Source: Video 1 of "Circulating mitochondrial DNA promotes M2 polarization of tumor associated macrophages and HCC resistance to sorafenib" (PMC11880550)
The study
The authors ask how DNA released from hepatocellular carcinoma cells treated with the drug sorafenib affects macrophages. They use cultured human and mouse cells and mouse tumour models.

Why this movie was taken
It accompanies an experiment in which macrophages derived from the human monocytic line THP-1 (made by 24 h in 150 nM PMA) were incubated with nuclear DNA or mitochondrial DNA (mtDNA) isolated from human hepatocellular carcinoma cells, alongside a positive control, and their shape was examined. The file is captioned only "Video" and has no labels; from the text it most likely shows the mtDNA condition, but this is not stated, and the cell type is taken from the text. It appears to be a single-panel, greyscale transmitted-light view with no fluorescent marker. No clock or scale bar is printed, and frame interval, total duration and time of DNA addition are not given. The file has 432 frames, only about 81 of them distinct, so many are repeats.

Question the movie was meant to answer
Does the appearance of the macrophages change over time during incubation with the added DNA, and if so, how?

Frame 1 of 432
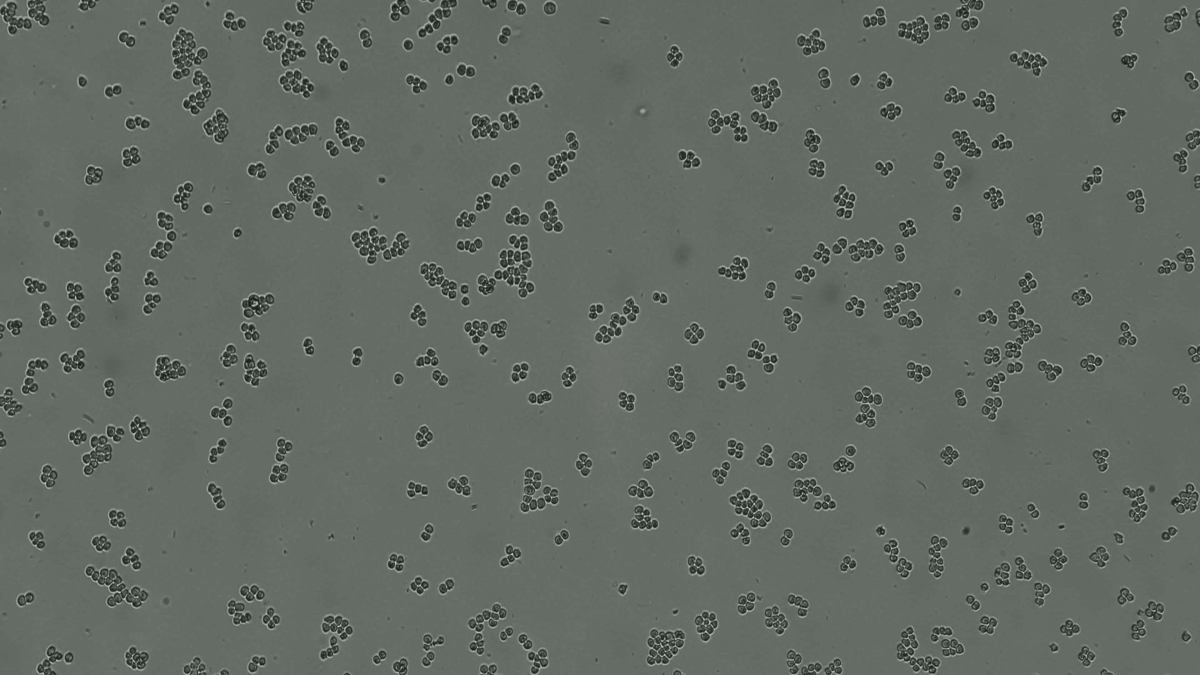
The cells here are probably THP-1 macrophages, human leukaemic monocytes pushed toward a macrophage state by PMA. PMA activates protein kinase C, which in THP-1 cells generally slows or stops proliferation and promotes integrin-based adhesion; actin-driven protrusions then let the cells spread, crawl and engulf material. The experiment asks whether DNA from hepatocellular carcinoma cells changes that behaviour. In other work, macrophages take DNA up into endosomes, where TLR9 senses CpG-rich mtDNA, or detect it in the cytosol through cGAS–STING or inflammasome sensors. The resulting signalling can alter cytokine output, and adhesion and shape may change with it. This view has no reporter for any of these steps, so shape and position are the only readouts.

At the start the cells are compact and hardly spread: nearly all are round, with smooth outlines and no protrusions resolvable at this magnification. Most sit in small groups, typically of two to four cells, and few are alone. The many neat twos and fours fit daughters that never separated after division; homotypic adhesion through LFA-1 and ICAM-1, or settling together, could give groups too, and one frame cannot decide. Few cells look fragmented, arguing against widespread lysis. The roundness suggests weak or recent attachment, giving a clear baseline for any later spreading, but one frame cannot show how firmly they adhere.

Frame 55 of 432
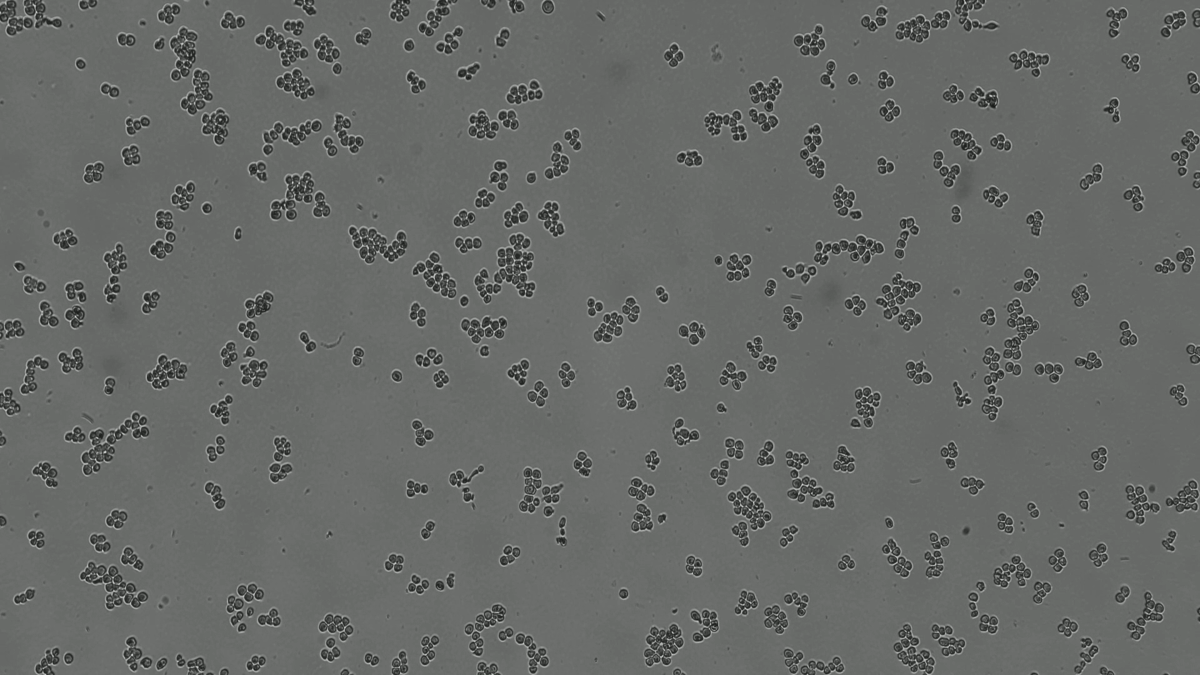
A minority of the cells have begun to polarise and crawl, while most stay round and in their original groups. Individual cells at the edges of clusters stretch into spindle or tailed shapes. At least one, beside a cluster in the right half of the field, became long and thin, then shortened and rounded again before extending a new process. This extend-and-retract cycle suggests active motility rather than stable spreading: probably Rac- and Cdc42-driven actin pushes the front out while RhoA–myosin contraction pulls in the rear. Cells jostle and turn against their neighbours inside the clusters, so their contacts are pliable and their grip on the substrate is probably weak.

Some cells are also dividing already. Near the lower-central cluster, a pair of round cells becomes three and then four smaller cells in place, with no neighbour arriving, so the daughters stay attached. This is unexpected for fully differentiated cells: in other work, 24 h of PMA left fewer than 10% of THP-1 cells in S phase (PMC7347797). Differentiation may be incomplete. PMA alone can promote polarity and crawling, so without an untreated comparison these cannot be credited to the DNA.

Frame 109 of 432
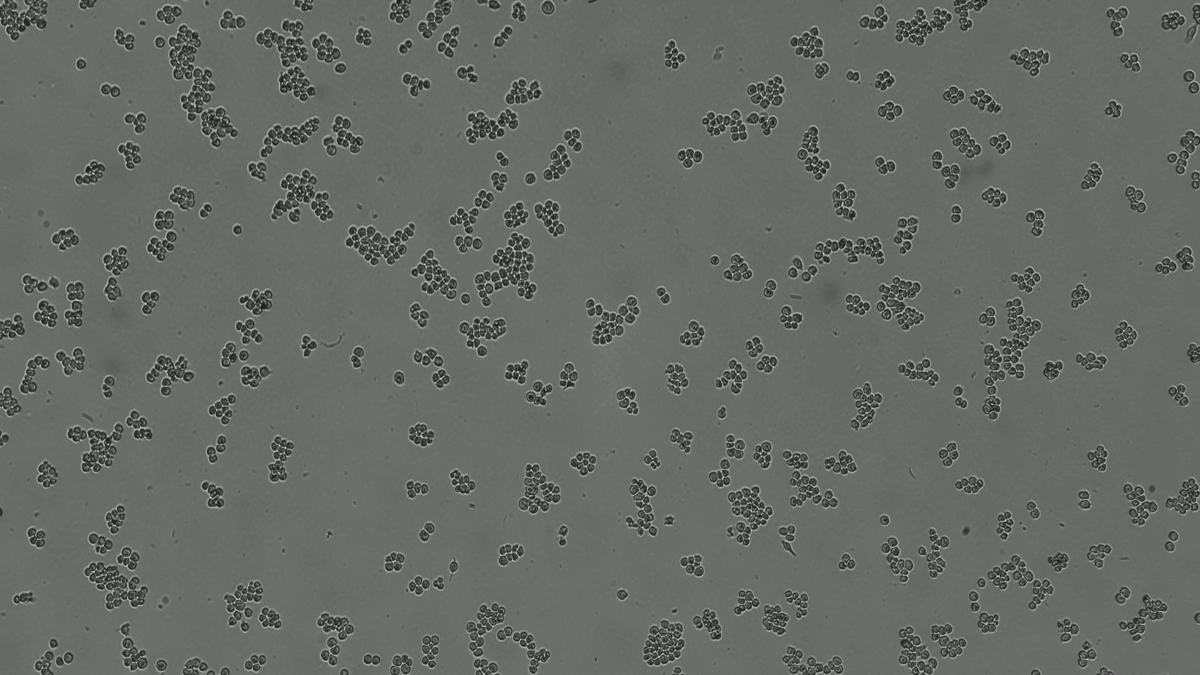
Several groups gain cells while holding their positions, and division explains the clearest case. A group of four left of centre becomes a compact rosette of about nine, with most of the gain falling in a short stretch mid-interval. One of the four is replaced by two half-sized cells, and the others follow within the next two or three images, so the sisters divide almost together and their daughters stay attached. The new cells are visibly smaller than their parents and no cell or group is seen arriving, which argues against crawling in or unstacking. Groups of this kind are therefore probably small clones. Continued division would be unexpected for fully PMA-differentiated THP-1 cells, so differentiation may be incomplete.

Meanwhile elongation remains rare and mostly transient: the tailed cell beside a lower-central group soon pulls back into a compact group, while other cells become spindle-shaped elsewhere, and one tailed cell just below the lower-central cluster keeps its shape to the end of the interval. Most cells are still round, so there is no population-wide spreading yet.

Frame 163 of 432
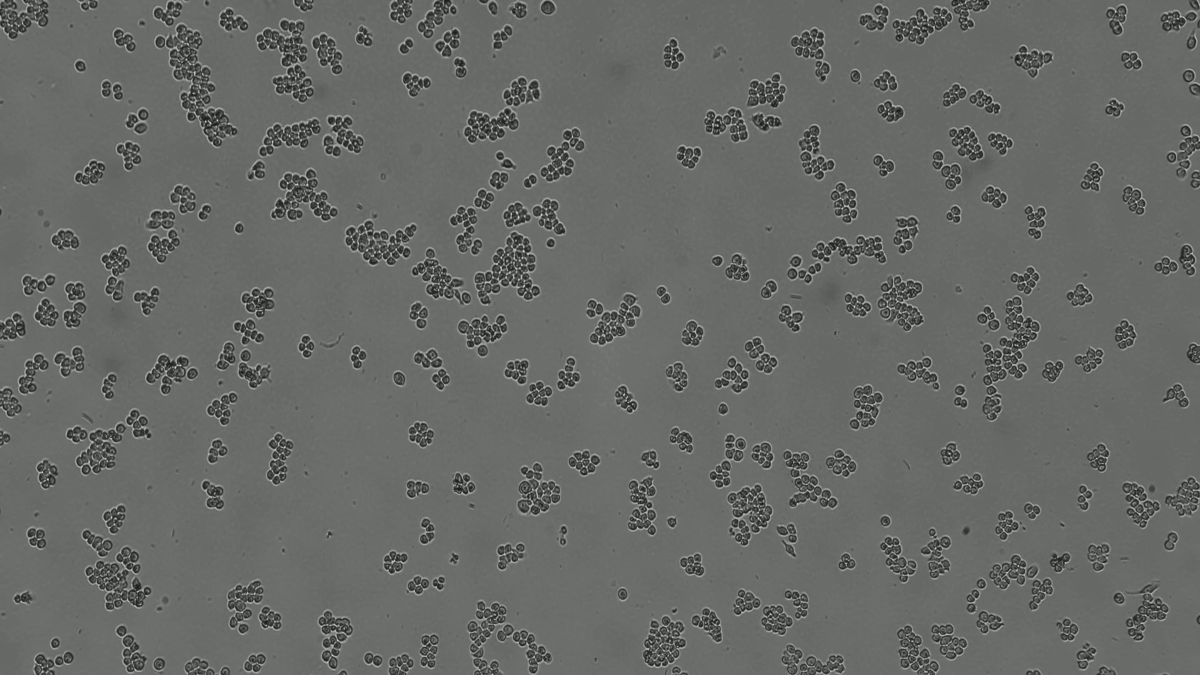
A small set of cells now protrudes more strongly, and in more varied forms, while most of the population stays round. Cells shift less against their neighbours than before, which suggests firmer settling. Near the lower right edge, a cell beside a group has sent out long, thin processes, and the tailed cell below the lower-central cluster keeps its spindle shape throughout. Such lasting extension suggests that integrin contacts hold in a few cells.

The response is still reversible elsewhere: a teardrop-shaped cell right of centre rounds up again, and irregular cells in a small group left of it pull back into compact contact. Contractility therefore probably still outweighs adhesion in most cells.

A lone cell below centre, which had a lemon-shaped body with a thin tail at each end, abruptly loses its tails, darkens, and shrinks stepwise into a small, ragged remnant that stays put. This looks like death with condensation and fragmentation rather than protrusion.

No single group nearly doubles, but cell number across the field rises by roughly a tenth, so division probably continues, scattered over many groups. More active shapes fit PMA-driven maturation or DNA sensing equally well, and shape alone cannot separate them.

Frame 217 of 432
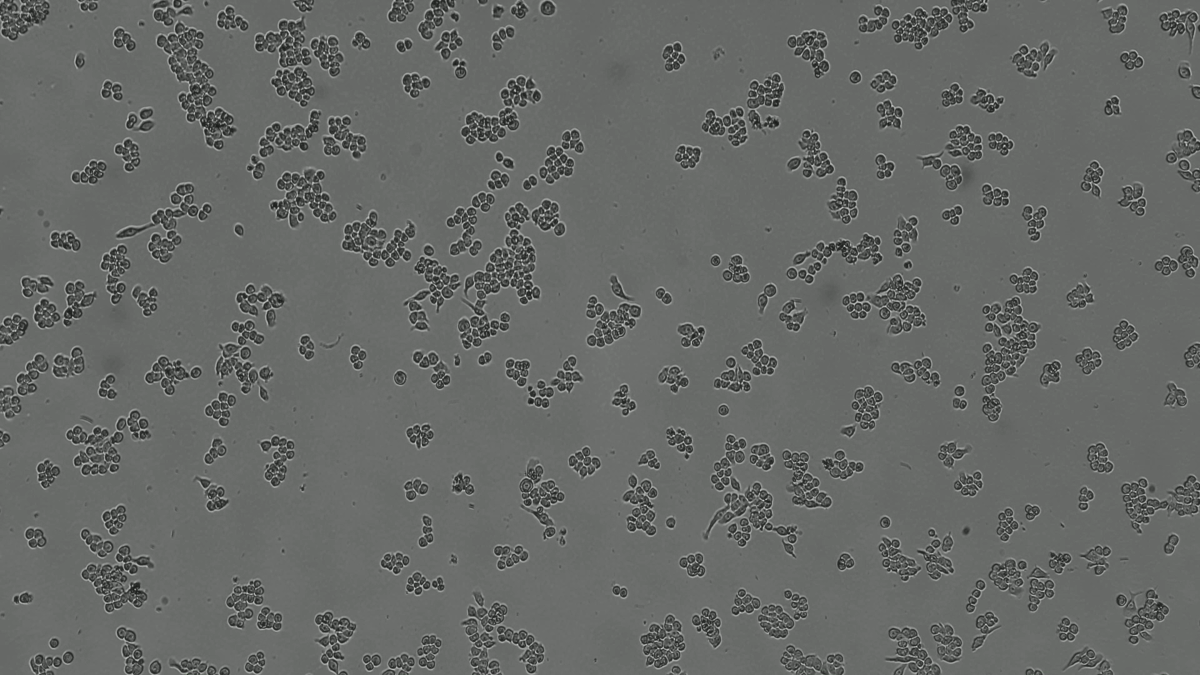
Polarisation has spread from a few scattered cells to a sizeable minority across the field, and some of these shapes now last longer. The change builds gradually and mainly at group margins, where cells with a free side taper outward while most neighbours stay round. A spindle extending from a small upper-left group appears early and persists through the rest of the interval, and left of centre a stretched cell spans the gap between two clusters. Longer processes also reach out from a large lower-central group.

Lasting extension suggests that integrin contacts now hold against myosin contraction in these cells, perhaps as PMA-induced adhesion proteins accumulate. Free edges probably favour this by giving protrusions open substrate. Shapes still vary: some cells beside the bridging cell lengthen, then shorten again.

Most groups remain in place and none clearly doubles, but cell number across the field again rises by about a tenth, so growth runs alongside the shape change. The delayed, field-wide onset fits either DNA-triggered signalling or continuing PMA differentiation.

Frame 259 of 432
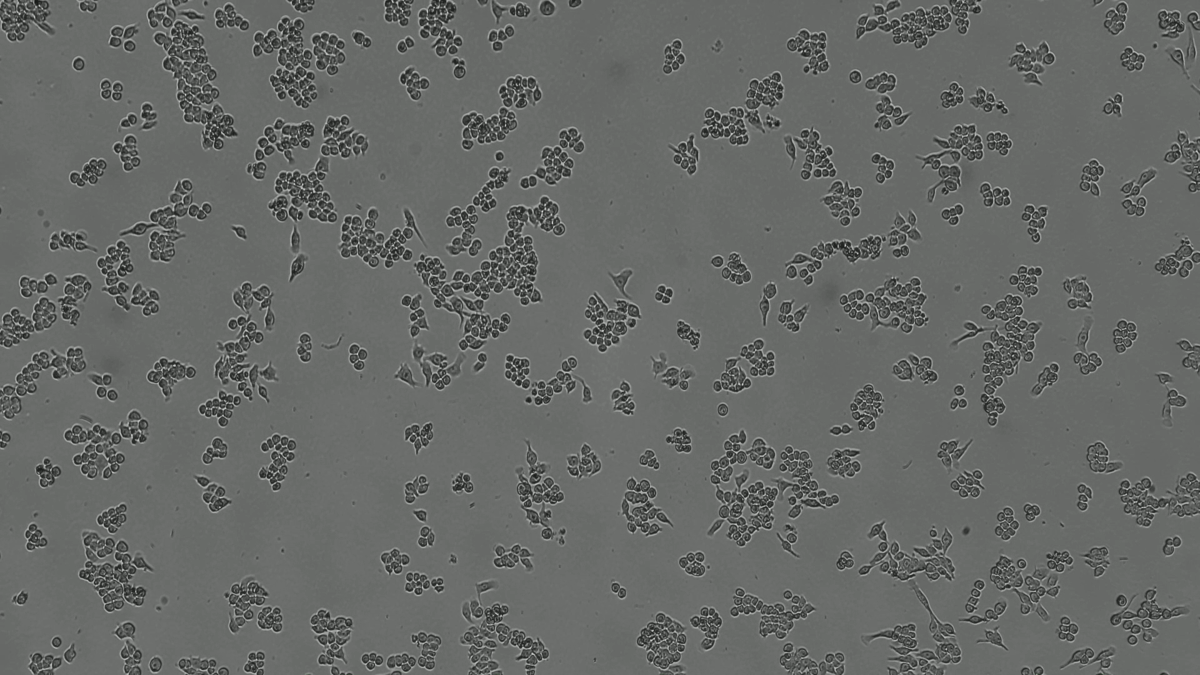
Some polarised cells now turn shape into travel, leaving their groups rather than only probing from the edge. Left of centre, a cell at the end of a small group tapers, pulls free as a spindle and moves toward the large cluster above. That cluster's lowest cell lengthens downward until the two nearly touch. Crossing open substrate implies that front adhesions bear traction while rear and cell–cell contacts release, probably through myosin contraction. The approach could be chemotaxis or contact by chance.

Nearby, a lone round cell becomes lemon-shaped, then angular, beside a group where some cells look flatter and fainter, as thinly spread cells do. Being solitary, it shows that polarising needs no neighbour. More spindles appear across the field, yet most cells remain round, and the long processes of the lower-central group have largely pulled back, so extension there was less lasting than I suggested. Increasing adhesion and motility fit macrophage maturation or activation, but do not identify DNA as the cause.

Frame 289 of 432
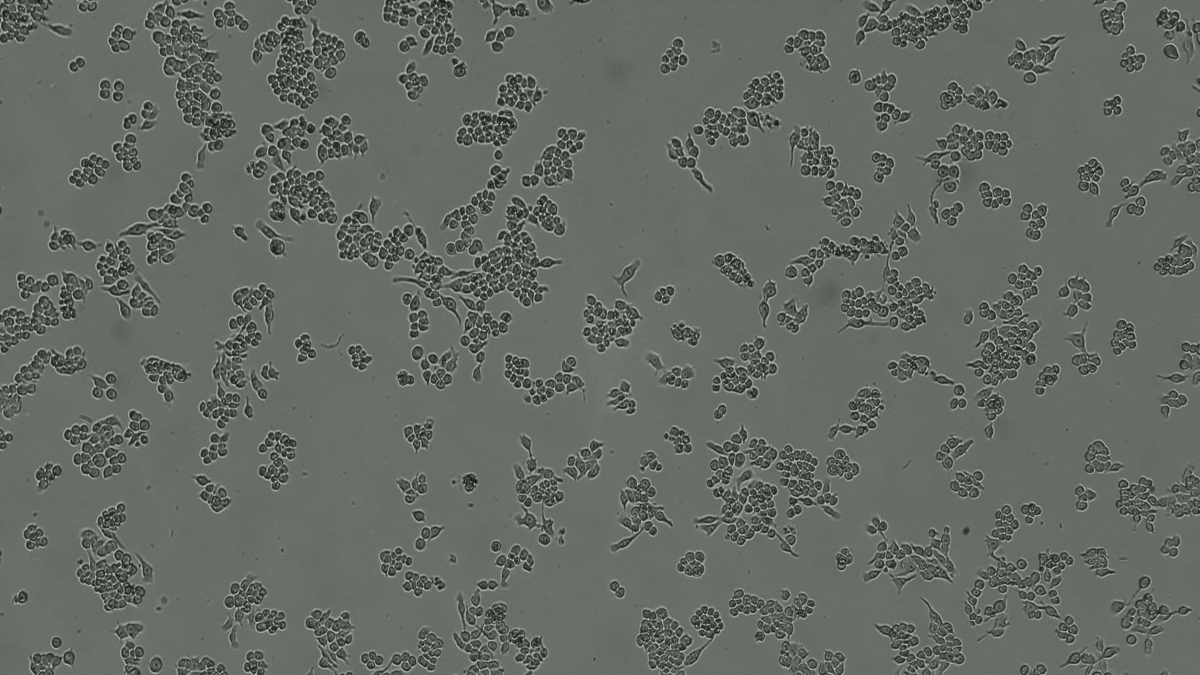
Polarised cells keep making and breaking contacts, and some round up to divide. Left of centre, the two spindles below the large cluster meet, but the lower one then quickly rounds into a dark, granular-looking sphere and drifts away. Soon after, it lies against a tapered cell on open substrate, probably the upper spindle now released from the cluster. Their renewed contact fits attraction or adhesion better than one chance collision, though it does not prove either. The sphere shows no cleavage or blebbing, so de-adhesion, entry into mitosis or early injury are all possible.

Elsewhere the rounding has a clearer meaning. In the lower centre, a free, flattened spindle becomes a smooth sphere and, one image later, two small touching cells that begin to taper again: mitotic rounding, cleavage and respreading. Right of the left-centre column, a flattened, pointed cell also becomes a sphere and then lobed, probably an irregular division. Part of the shape reversal is therefore cell cycle, not failed adhesion.

Spindles line the lower edge of the central cluster and emerge from several other groups. In the lower centre, a small dark group compacts into a ball, perhaps by stacking or by dying. Most cells remain round, so the response is still heterogeneous and not attributable to DNA.

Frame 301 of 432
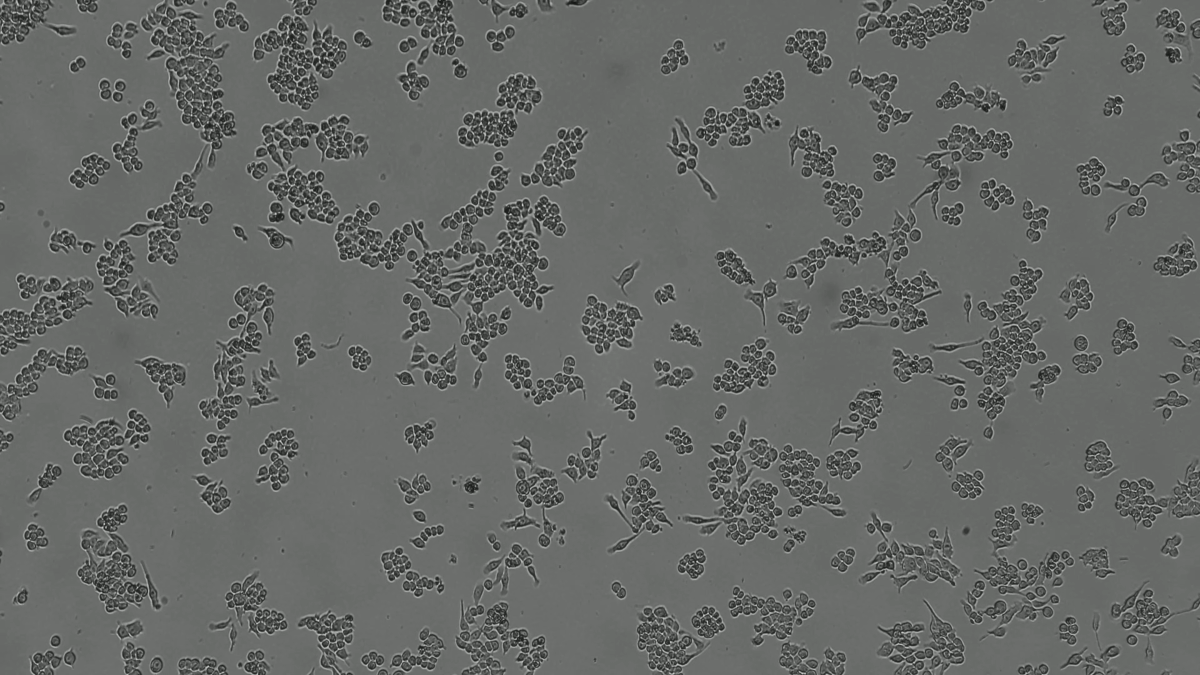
Polarisation strengthens across the field, and more cells now put out processes from both group margins and open substrate. Spindles extend from the right-hand cluster and the lower-left group, while paired tapered cells reach from the large upper-left cluster toward the group below. A cell right of centre gains several points and a long tail. The change is spread over the interval and is no larger than in neighbouring stretches, so it fits a gradual rise in cells whose integrin contacts resist myosin contraction, not a synchronised switch.

Cells divide at the same time. In the lower centre, a smooth, round cell beside a spindle-bearing group cleaves into two small cells, and nearby two large cells in a short row are replaced by four smaller ones.

Left of centre, the granular sphere stays round; the pointed ends beside it belong to the tapered cell pressed against it, so the reason for its rounding is unresolved. Turnover continues: the long process left of the central cluster is lost, and a tailed cell at far right rounds up. The lower-centre dark ball becomes ragged, making injury more likely there. Many cells remain round, and DNA and PMA effects remain inseparable.

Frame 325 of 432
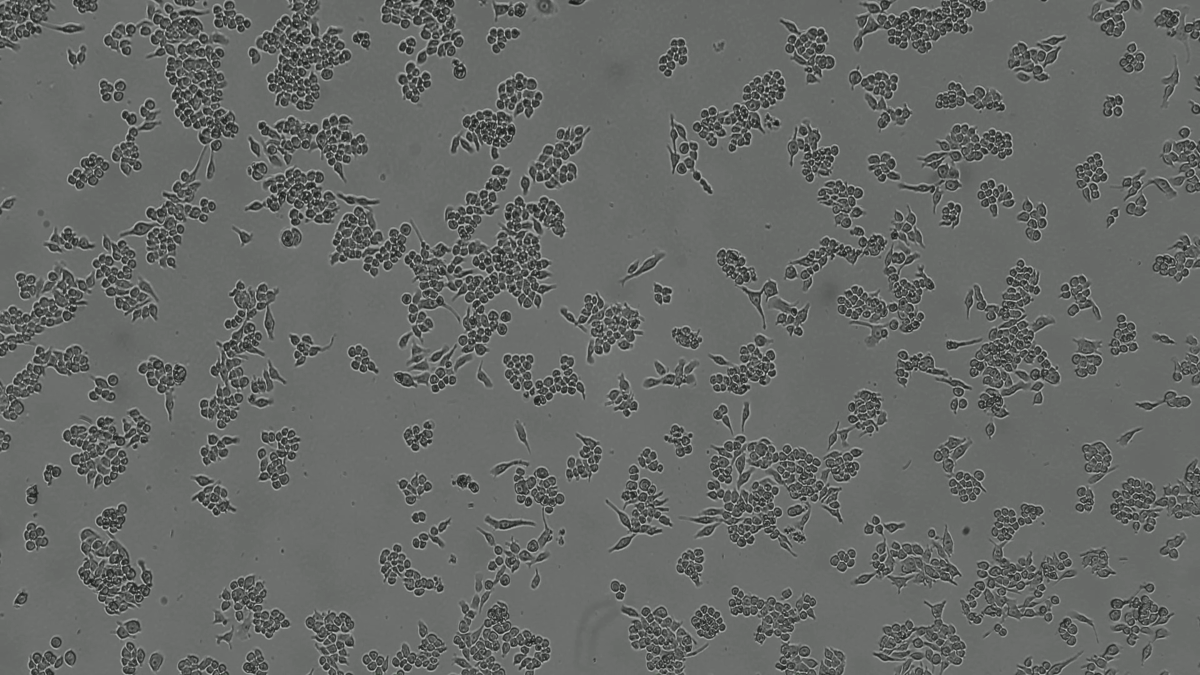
Polarisation now reaches cells in groups that had stayed compact, and more of these cells crawl onto open substrate. The central rosette sends tapered cells outward, two spindles project from the top of the large lower-central cluster, and spindles lie free beside the smaller cluster to its left. This outward movement suggests that substrate traction increasingly competes with cell–cell adhesion. Turnover continues: the lower-left group loses its long spindle, and many cells remain round.

Rounding again precedes division. In the lower centre, a lone lemon-shaped cell draws in its points, becomes a smooth sphere and then cleaves into two touching daughters.

Left of centre, the granular sphere stays round while the tapered cell beside it retracts its points and packs against it, leaving two outlines in close contact; no cleavage is seen. The lower-centre dark ball elongates and breaks its outline, ending as a dark mass beside one rounder, intact-looking cell, which favours dying cells with a survivor.

A small group nearer the left-centre column extends a process to a loose filament that had lain still beside it, and the two now appear joined. This could be capture of debris, but uptake is not visible. None of this identifies DNA as the cause.

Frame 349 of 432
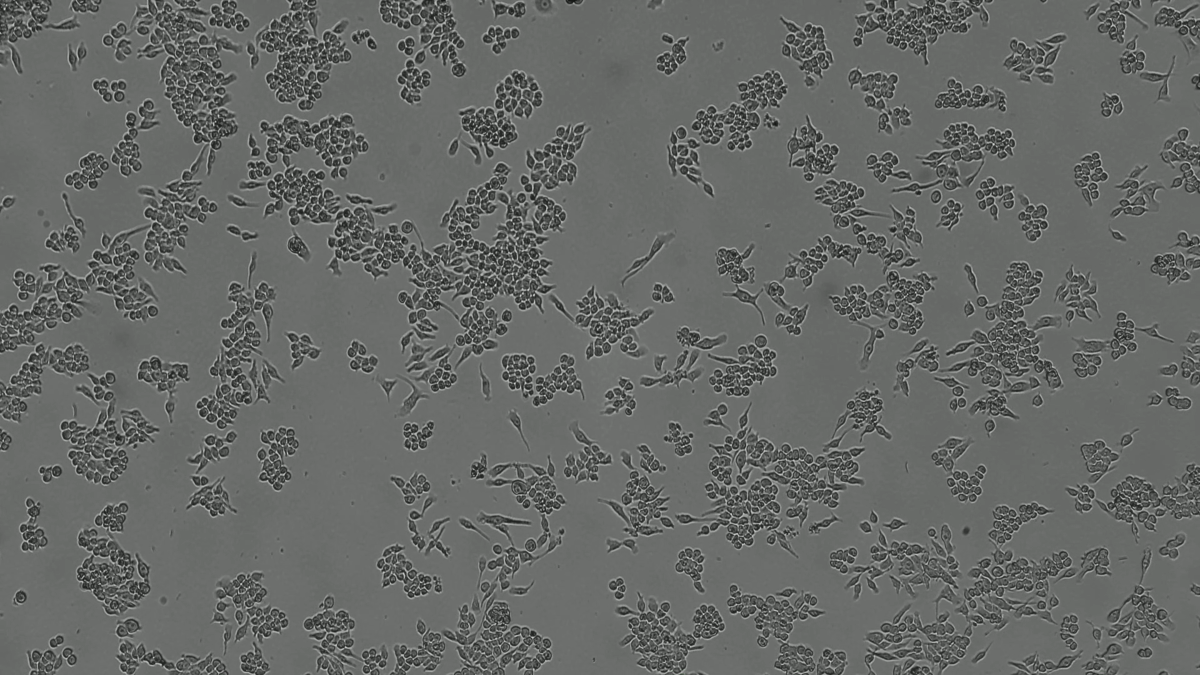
Polarised cells begin to flatten as well as elongate, which points to stronger substrate adhesion. Two cells leave the lower rim of the central cluster, first as tapered shapes, then broaden into faint, multi-pointed forms on open substrate. Thin lamellae probably spread from several integrin-anchored fronts, though earlier flattening proved reversible. Elsewhere, a long spindle emerges and persists at the top of the left-centre column, and lower-right groups loosen into tapered cells; many cells still stay round. Cell number keeps rising, by about a tenth over the interval.

Left of centre, the granular sphere and the cell packed against it remain two bodies, and at the end the smaller partner stretches out along its side. The sphere itself stays round without cleaving. The lone small cell nearby rounds up, then elongates again.

The filament joined to the small group shortens step by step toward the cell holding it and then disappears, leaving that cell plumper. Because the filament had lain free and still for most of the movie, this fits a macrophage pulling in and taking up debris, although uptake itself is not resolved. The ragged dark ball shifts until it touches a spindle-bearing group and puts out an extension, so it holds at least one motile cell; engulfment is not visible. DNA and PMA remain indistinguishable as causes.

